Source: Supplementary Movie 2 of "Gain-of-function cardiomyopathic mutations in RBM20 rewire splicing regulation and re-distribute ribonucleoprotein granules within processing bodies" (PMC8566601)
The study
The authors edit human iPSCs (WTC11 line) to carry the cardiomyopathy mutation RBM20 R636S on one or both alleles, or a knockout, differentiate them into cardiomyocytes, and compare electrical activity, contractility, RNA splicing, RNA binding and RBM20 localisation with wild type.

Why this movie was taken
It introduces the three-dimensional engineered heart tissues used to assess contractility. iPSC-derived cardiomyocytes and supporting HS27a human bone marrow stromal cells are cast in a fibrin gel around a pair of silicone (PDMS) posts, 8 mm apart at casting. The left post is flexible; the right post is stiffened with a glass capillary. The tissue is in culture without electrical pacing. The genotype and tissue age are not stated for this movie. Brightfield, 2x, no fluorescent marker, single panel; 66 fps, played in real time, about 5 s. Scale bar 1000 µm.

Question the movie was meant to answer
What does the unpaced tissue do over a few seconds, and how does each post behave?

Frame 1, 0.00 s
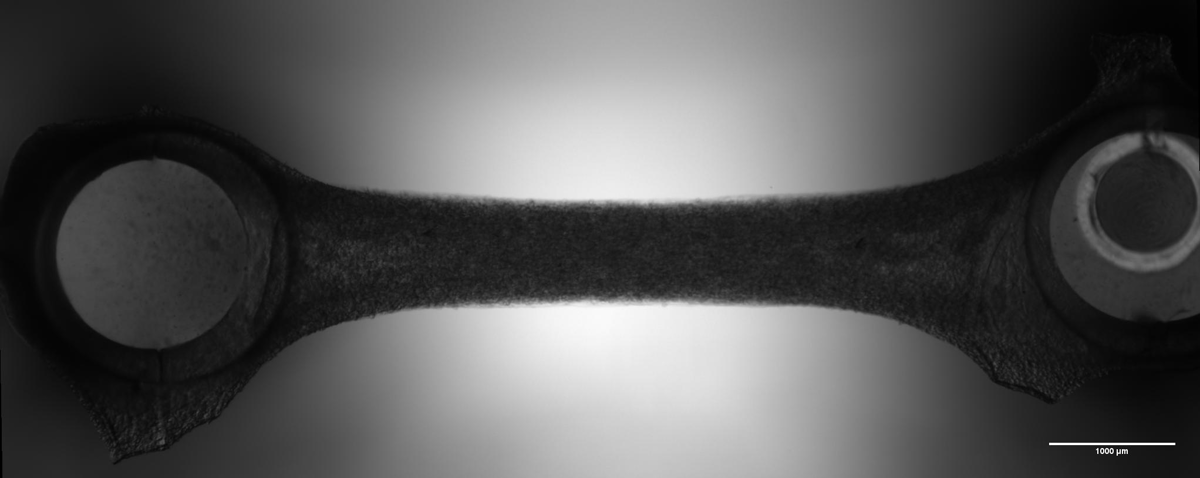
This engineered heart tissue is a miniature muscle strip: iPSC-derived cardiomyocytes supply the force, while HS27a stromal cells probably did much of the work of compacting the fibrin gel. The tissue has already remodelled into a continuous, light-scattering band about 0.8 mm wide at its waist, flaring into collars that wrap both posts. The posts resist shortening, so tension runs along the strip, and the faint lengthwise grain fits cells and matrix aligned on that axis, though single cells and sarcomeres are not resolved.

In cardiac muscle generally, an action potential opens L-type calcium channels, the sarcoplasmic reticulum releases more calcium, and troponin lets myosin pull on actin; gap junctions spread excitation so the cells shorten together. Immature iPSC-cardiomyocytes often fire by themselves, so this unpaced tissue can show whether it has its own rhythm. Shortening should bend the flexible post inward, reporting force, while the post holding the glass capillary, seen as a bright ring, should act as an anchor. RBM20 matters because it controls splicing of titin and calcium-handling genes such as CAMK2D and RYR2.

The tissue is intact and attached at both ends, its posts roughly 8 mm apart, near the casting distance. One frame cannot tell rest from contraction; this position is the reference.

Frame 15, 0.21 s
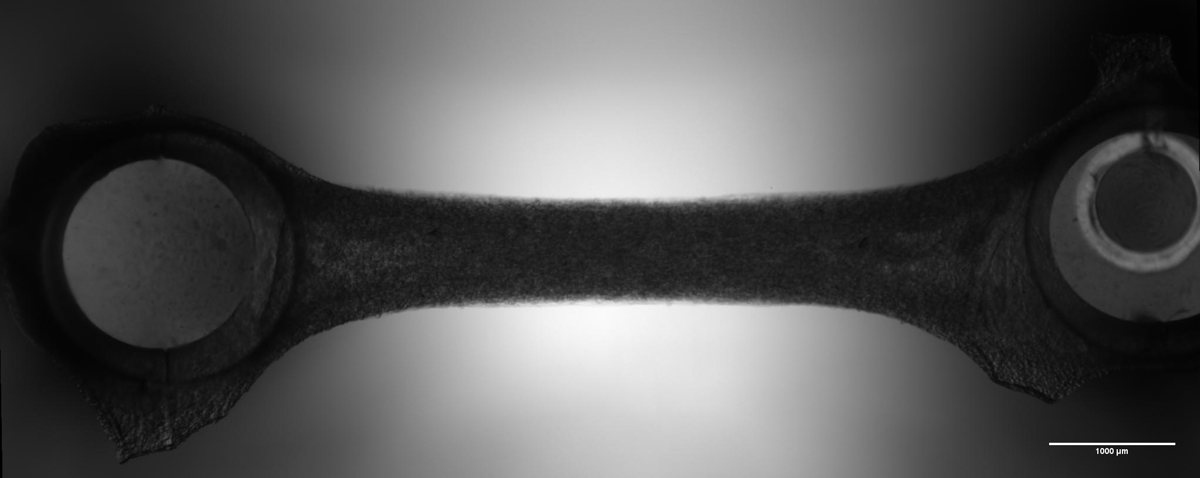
The unpaced tissue has begun to contract, so its cardiomyocytes are generating force without an external stimulus. The flexible post and its tissue collar are drawn roughly 50 µm inward, while the stiffened post shows no visible movement. That difference argues against stage drift and means the strip has shortened by about 0.6% of its length.

The pull is gradual: the flexible post barely moves in the first 0.08 s, then gains speed and is still travelling at 0.21 s, so peak contraction has not been reached. The starting position was therefore probably close to diastolic rest.

The strip does not shorten all at once. At 0.11 s nearly all the shortening lies in the half next to the anchored post, and the flexible half is carried along almost unchanged. By 0.21 s the muscle beside the anchored post has shortened by about 1.8% and the flexible end by only 0.4%. An impulse starting toward the anchored end and passed on through gap junctions would do this, but stiffer or weaker muscle at the flexible end could also delay its shortening. Neither voltage nor calcium is visible. A single shortening does not yet establish a rhythm.

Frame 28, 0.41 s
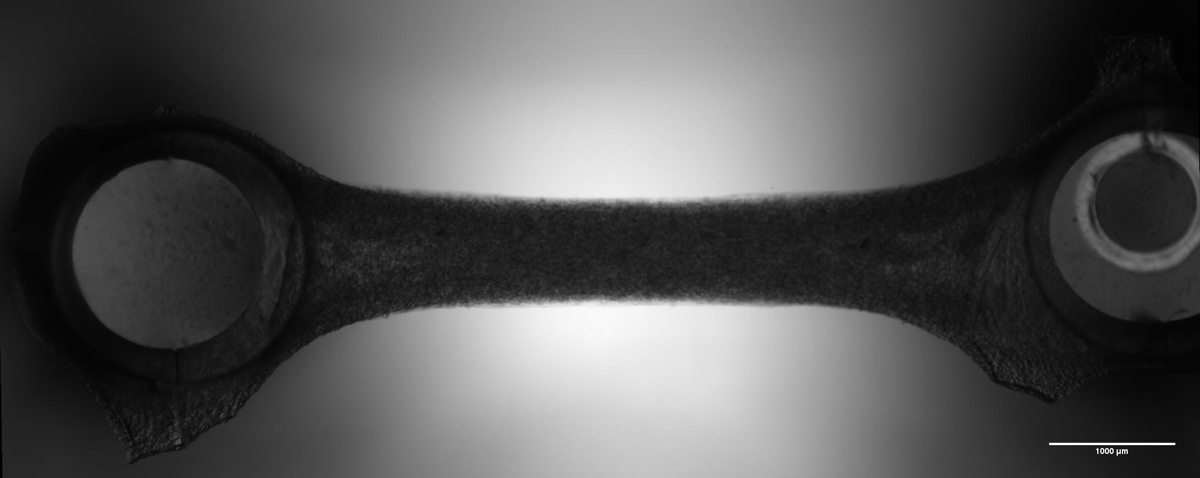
The cardiomyocytes are still building force, but the contraction is slowing toward its peak. The flexible post is drawn a further 80 µm or so inward, about 130 µm from the reference position, so the strip has shortened by roughly 1.6%. The post moves fastest early in this interval, at around 0.5 mm/s, and by 0.41 s has slowed to less than half that, with no reversal yet. The stiffened post stays still.

The flexible end is now catching up, shortened by about 2.2% against 3.0% beside the anchored post, where shortening has already levelled off. The two ends are therefore at different points of the same twitch, and the slowing of the post blends an end that has finished with one still pulling. Because the post acts like a spring, each further micrometre still demands more force. Probably calcium is already being pumped back by SERCA in the cells that shortened first, since in cardiac muscle force lags the calcium transient.

The waist widens by roughly 7 µm, about 1%, as expected when muscle shortens at constant volume. A rise lasting over 0.3 s is slow but plausible for immature cardiomyocytes; it says nothing about genotype.

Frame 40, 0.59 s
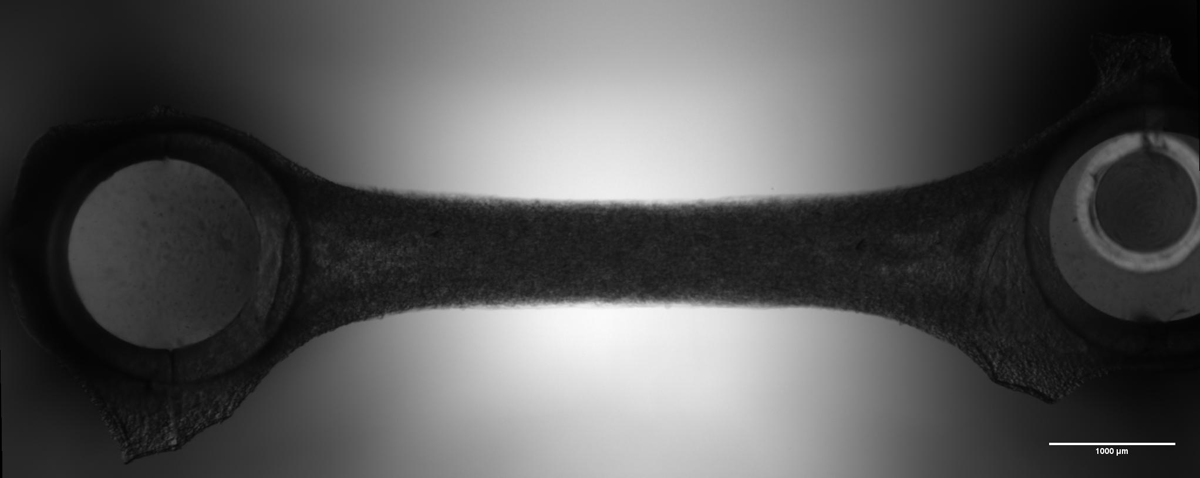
The tissue has passed peak contraction and begun to relax, so the cardiomyocytes are now losing force. The flexible post creeps in by about another 6 µm to its innermost position, 136 µm from rest, at 0.46 s, hovers within a few micrometres of it until about 0.50 s, then swings outward. By 0.59 s it has given back about 40 µm and is still speeding up, leaving just under 100 µm of inward deflection. The stiffened post remains still.

Relaxation is staggered like the contraction. The muscle beside the anchored post has already lost about two thirds of its shortening, while the flexible end, which peaked later, keeps nearly nine tenths. The rounded peak therefore partly reflects one end re-lengthening while the other still shortens, as well as a balance between cross-bridges attaching and detaching. As SERCA and the sodium-calcium exchanger probably lower cytosolic calcium, fewer cross-bridges hold, and the bent post re-stretches the strip. Titin may contribute to passive tension, but its role cannot be separated here from those of matrix and post.

This reversal shows a twitch rather than sustained contracture or slow stromal pulling. Full relaxation and a repeat beat remain to be seen.

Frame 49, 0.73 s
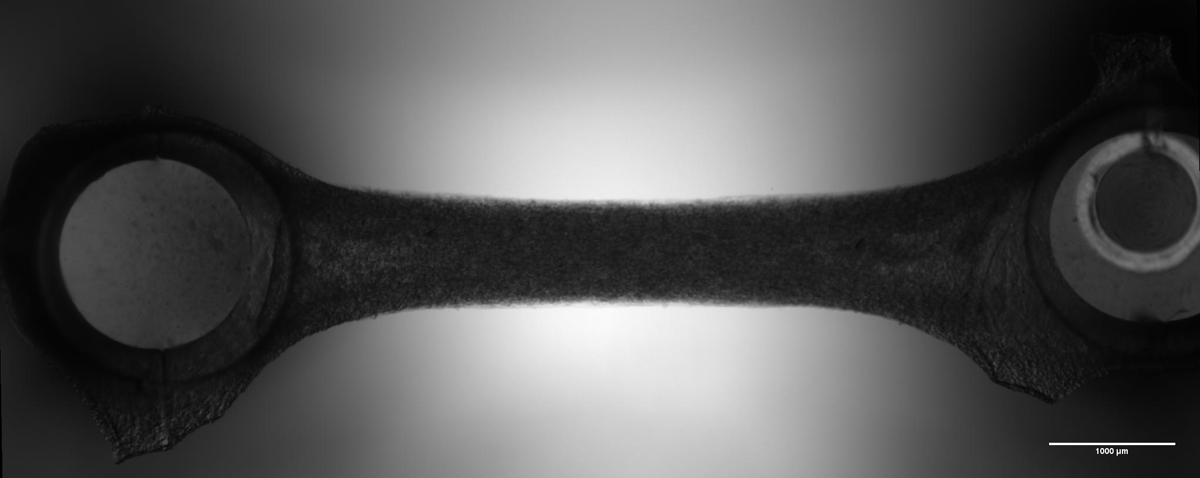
The tissue is now well into relaxation, with most of the force from this beat gone. The flexible post and its collar swing outward together by another 70 µm or so, leaving about 25 µm of inward deflection. The post moves at roughly 0.6 mm/s until about 0.67 s, then slows, and the stiffened post still does not move.

From its peak, the strip gives up about 80% of its shortening in under 0.3 s, somewhat faster than it built it. Switch-off is nonetheless not simultaneous: the muscle beside the anchored post falls to half its peak shortening about 0.1 s before the flexible end, in the same order as it contracted. Each region probably relaxes on its own clock after its own activation, as calcium removal leaves too few cross-bridges to hold the post, though regional differences in stiffness could contribute. The slowing fits a spring losing its drive as it straightens, while residual cross-bridges and viscous matrix damp its return; displacement alone cannot separate these.

The post is approaching the reference position, which supports the earlier view that this was close to diastolic rest, and shows no lasting stretch or slip. Relaxation is not yet complete.

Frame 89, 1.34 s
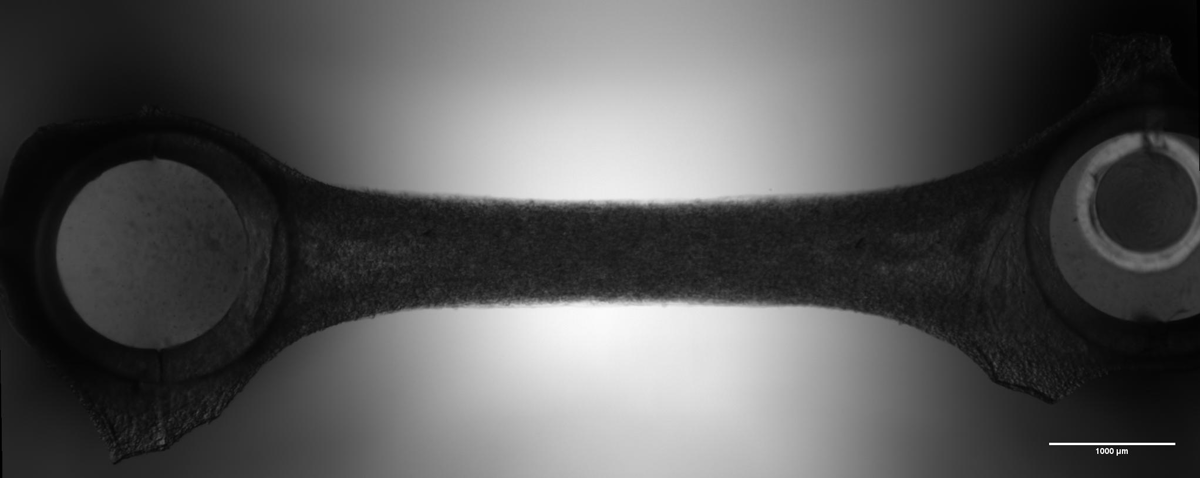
The tissue has finished relaxing and entered a quiet diastolic interval. The flexible post gives back its last 20 µm or so, most of it by about 0.84 s, then settles close to the reference position and holds there, without a measurable twitch, through 1.34 s. The stiffened post stays still. This return confirms that the starting position was diastolic rest, and the whole mechanical beat lasted roughly 0.8 s.

The slow tail probably reflects the last cross-bridges detaching and the matrix's viscous drag. The stable baseline argues against a growing contracture or large aftercontractions, though weak or local calcium release could go unseen. The strip stays straight between its posts, consistent with passive tension from matrix and cells.

In immature iPSC-cardiomyocytes, low IK1 and pacemaker currents such as If can let membrane voltage drift toward threshold during such a pause; that may be happening here, unseen. No second beat has begun more than 1.2 s after the first, so any regular rhythm must be slower than about 50 beats per minute.

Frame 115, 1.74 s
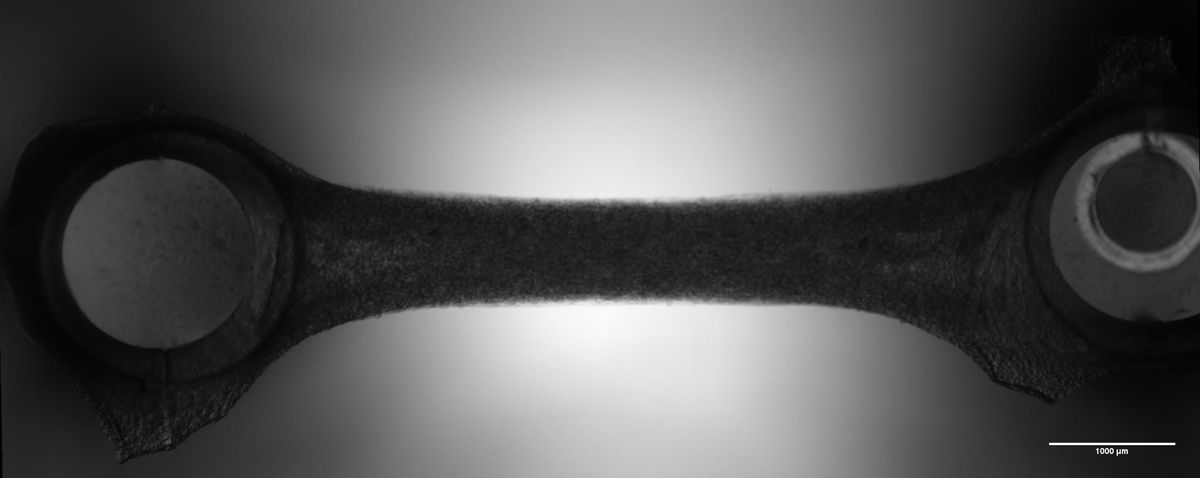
The tissue ends its diastolic pause and starts a second spontaneous contraction, so a single chance twitch is now less likely and the cardiomyocytes appear to generate their own rhythm. The flexible post stays at rest until about 1.54 s, then is drawn inward slowly at first and faster after about 1.65 s. It reaches roughly 50 µm of deflection at 1.74 s and is still moving, while the stiffened post stays still.

The order along the strip repeats: the muscle beside the anchored post has already shortened by about 1.8%, the middle by roughly half that or less, and the flexible end by only 0.3%. A repeat of the same sequence argues for a stable source of activation toward the anchored end, or a fixed mechanical difference between the ends; shortening alone cannot separate them.

The first beat reached a similar deflection at 0.21 s, giving a cycle of about 1.5 s, or roughly 40 beats per minute; regularity needs more beats. The similar early rise suggests that calcium stores and excitability have recovered. Pacemaker-like cells probably drifted to threshold and recruited their neighbours through gap junctions.

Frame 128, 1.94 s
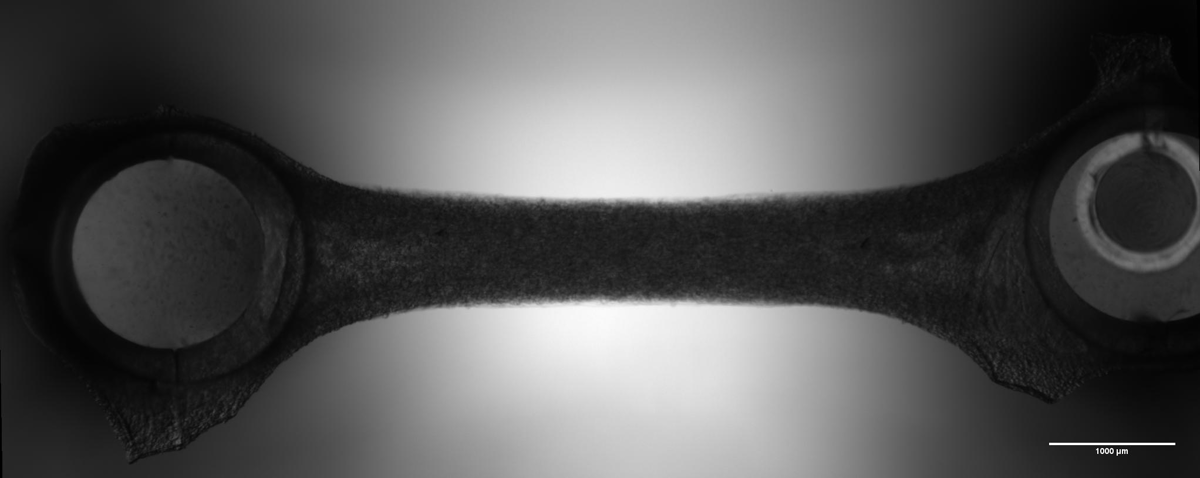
The second beat is following nearly the same course as the first, so the cardiomyocytes are again building force and slowing toward a peak. The flexible post is drawn in by about 80 µm more, to roughly 130 µm from rest, while the stiffened post stays still. It moves at around 0.5 mm/s early on, then at about half that or less by 1.94 s, with no reversal yet.

The first beat had reached the same deflection at 0.41 s, so the two rises match within what can be measured. Because the same post is bent equally far, the force is about the same. This suggests that the pause was long enough for sodium and calcium channels to recover and for SERCA to refill the sarcoplasmic reticulum, probably giving a similar calcium release and cross-bridge recruitment. It also argues against marked beat-to-beat alternation in strength, though two beats cannot exclude it, and the peak and relaxation of this beat are still to come.

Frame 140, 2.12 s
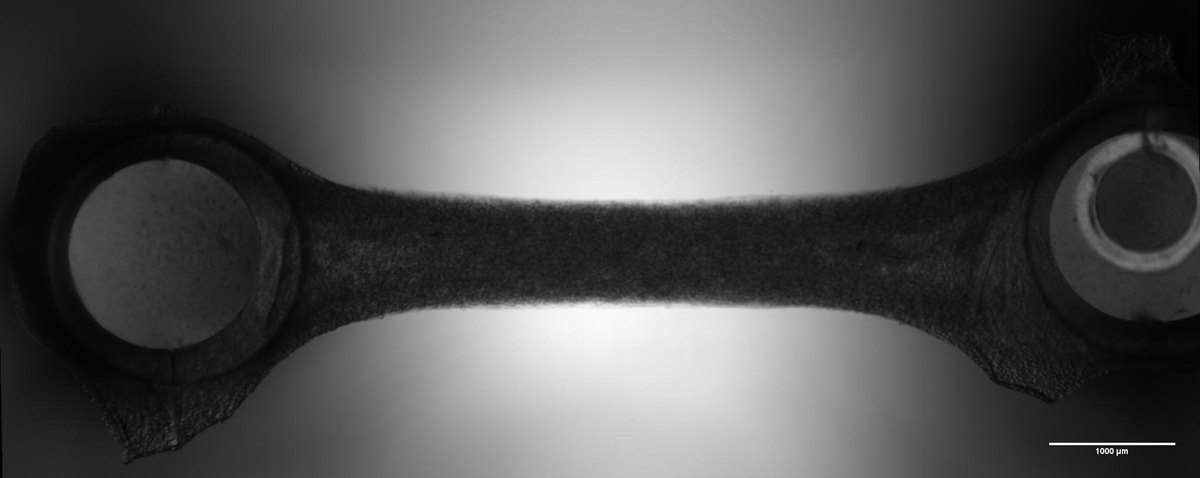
The second contraction has peaked and turned into relaxation, so this is again a complete twitch rather than a sustained pull. The flexible post creeps in by no more than about another 10 µm, reaches its innermost position, 136 µm from rest, at 2.00 s, stays within a few micrometres of it until about 2.03 s, then moves outward with increasing speed. By 2.12 s it has given back about 35 µm, leaving roughly 100 µm of deflection. The middle of the strip slides back even further, by about 40 µm, because the muscle beside the anchored post relaxes first while the flexible end is still almost fully shortened. The stiffened post stays still.

The first beat was at this same stage at 0.59 s, so peak force, its timing and the onset of relaxation repeat about 1.5 s later, within measurement limits. This suggests that calcium release and its removal, probably mainly by SERCA and the sodium-calcium exchanger, recur with similar amplitude and timing. It further weakens the case for strong mechanical alternans, although calcium itself is unseen and two beats remain a small sample.

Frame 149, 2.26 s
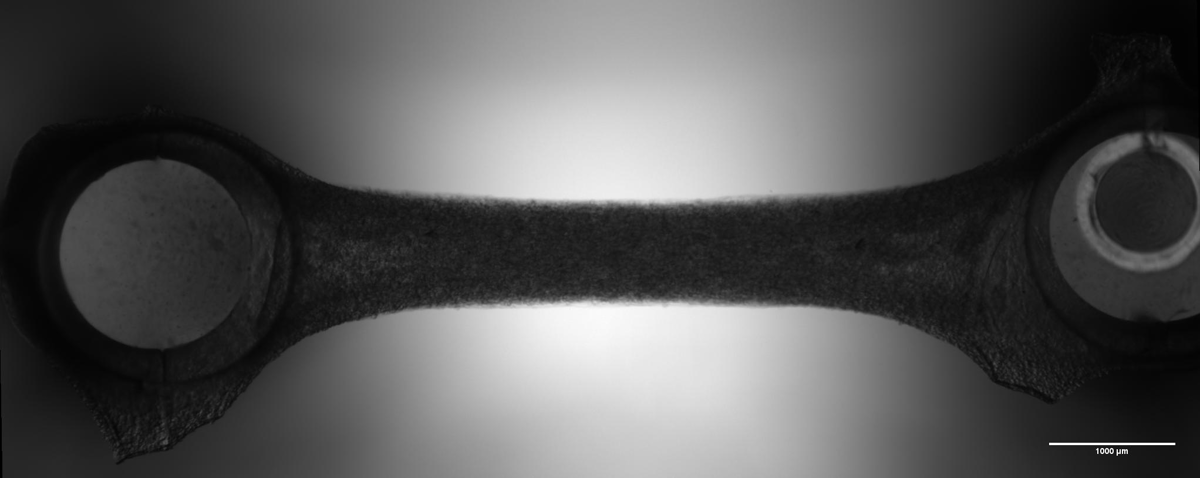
The second beat is now mostly over: force has fallen far enough for the flexible post and its collar to swing outward together by about another 70 µm, leaving just under 30 µm of deflection. The post moves fastest early on, at roughly 0.6 mm/s, and slows by about 2.2 s; the stiffened post stays still.

The first beat had reached this stage at 0.73 s, so relaxation also repeats about 1.5 s later, within measurement limits. Relaxation costs energy too: cross-bridges need ATP to detach, and SERCA needs it to pump calcium. The matching decline therefore suggests that neither process is failing between these beats, although calcium and ATP are unseen. As the post straightens, it returns elastic energy stored during contraction and re-stretches the muscle, probably resetting sarcomere length for the next beat.

The collar keeps its place on the post, so the outward movement reflects falling force rather than slippage. The last of the relaxation is still to come.

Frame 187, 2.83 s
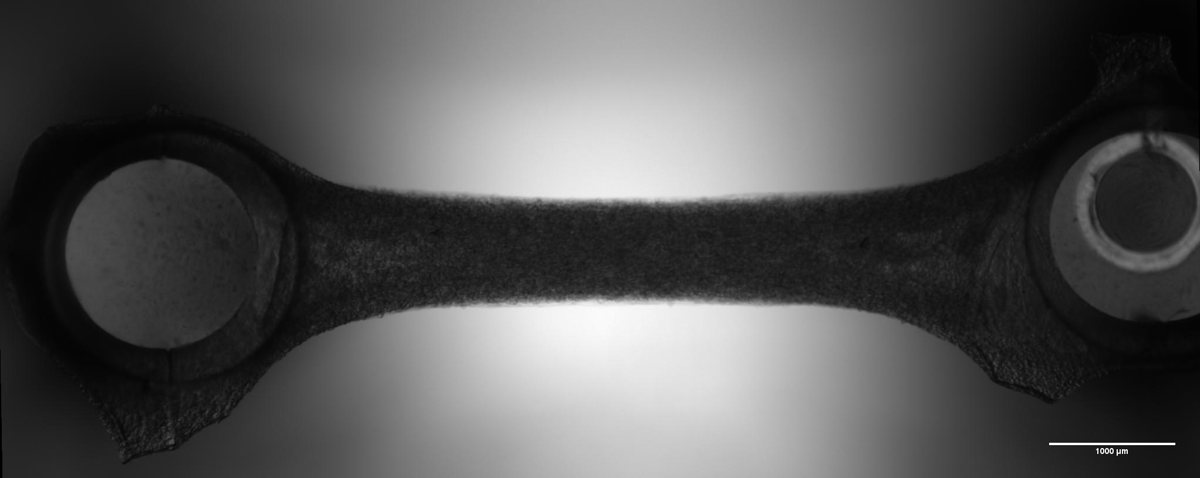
The tissue finishes relaxing, rests, and fires a third beat. The flexible post gives back its last 25 µm or so by about 2.45 s and holds near rest through 2.64 s. It starts inward at about 2.7 s and reaches roughly 75 µm by 2.83 s, still rising, while the stiffened post stays still.

By the clock this beat follows the second by only about 1.1 s, against 1.5 s before, but the biology probably did not change. In the middle of the smooth final relaxation, at about 2.35 s, the post's return doubles in speed from one frame to the next, and from there it follows the first beat's tail exactly if each frame covers twice as much time. A pacemaker speeding up could not do this to a relaxation already under way; a change in frame spacing can. The third rise is also twice as fast as the second.

Counting the later frames double, the interval from the second beat equals that between the first two. The tissue therefore probably keeps one steady rhythm, with pacemaker-like cells reaching threshold on schedule and the muscle excitable again after a full pause. Whether it is nearer 40 or 80 beats per minute depends on which spacing is real.

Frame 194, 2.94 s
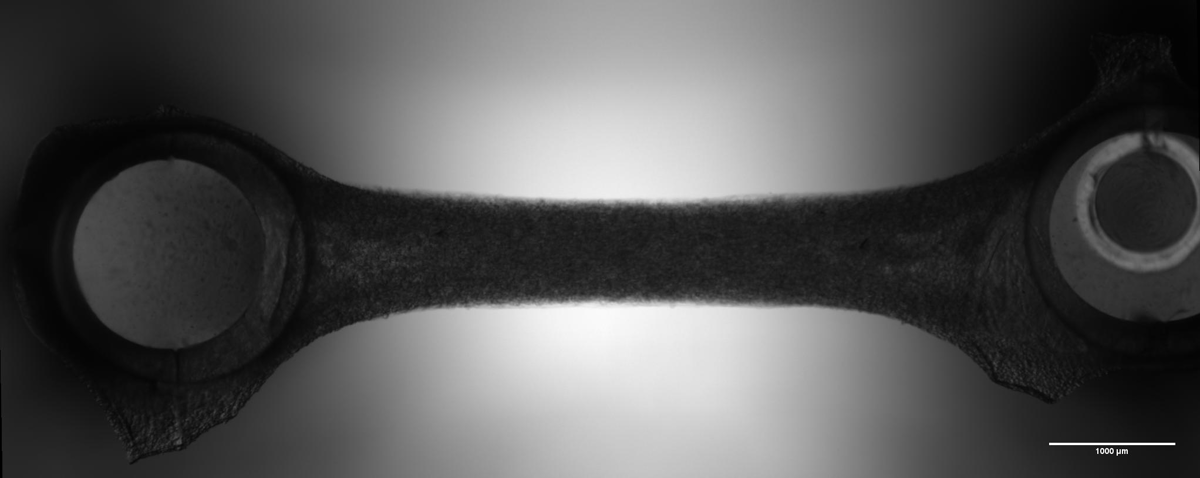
The cardiomyocytes bring the third beat to its peak at full strength. The flexible post is drawn in about 60 µm more, to 136 µm from rest, the same as in the first two beats. It moves at up to about 0.9 mm/s, then slows sharply after about 2.90 s and is essentially stopped at 2.94 s, while the stiffened post stays still.

The rise takes half as long by the clock as in the second beat, yet its shape is the same: taking every second frame of the second rise reproduces this one to within a fraction of a micrometre. A real speeding of calcium release and cross-bridge cycling would be unlikely to scale every part of the rise by exactly two and leave the peak untouched, so the doubled frame spacing remains the better explanation.

The equal peak therefore says that the cardiomyocytes recovered normally between evenly spaced beats, with SERCA probably refilling the sarcoplasmic reticulum and sodium and calcium channels regaining excitability. It is no longer a test of how an early beat performs.

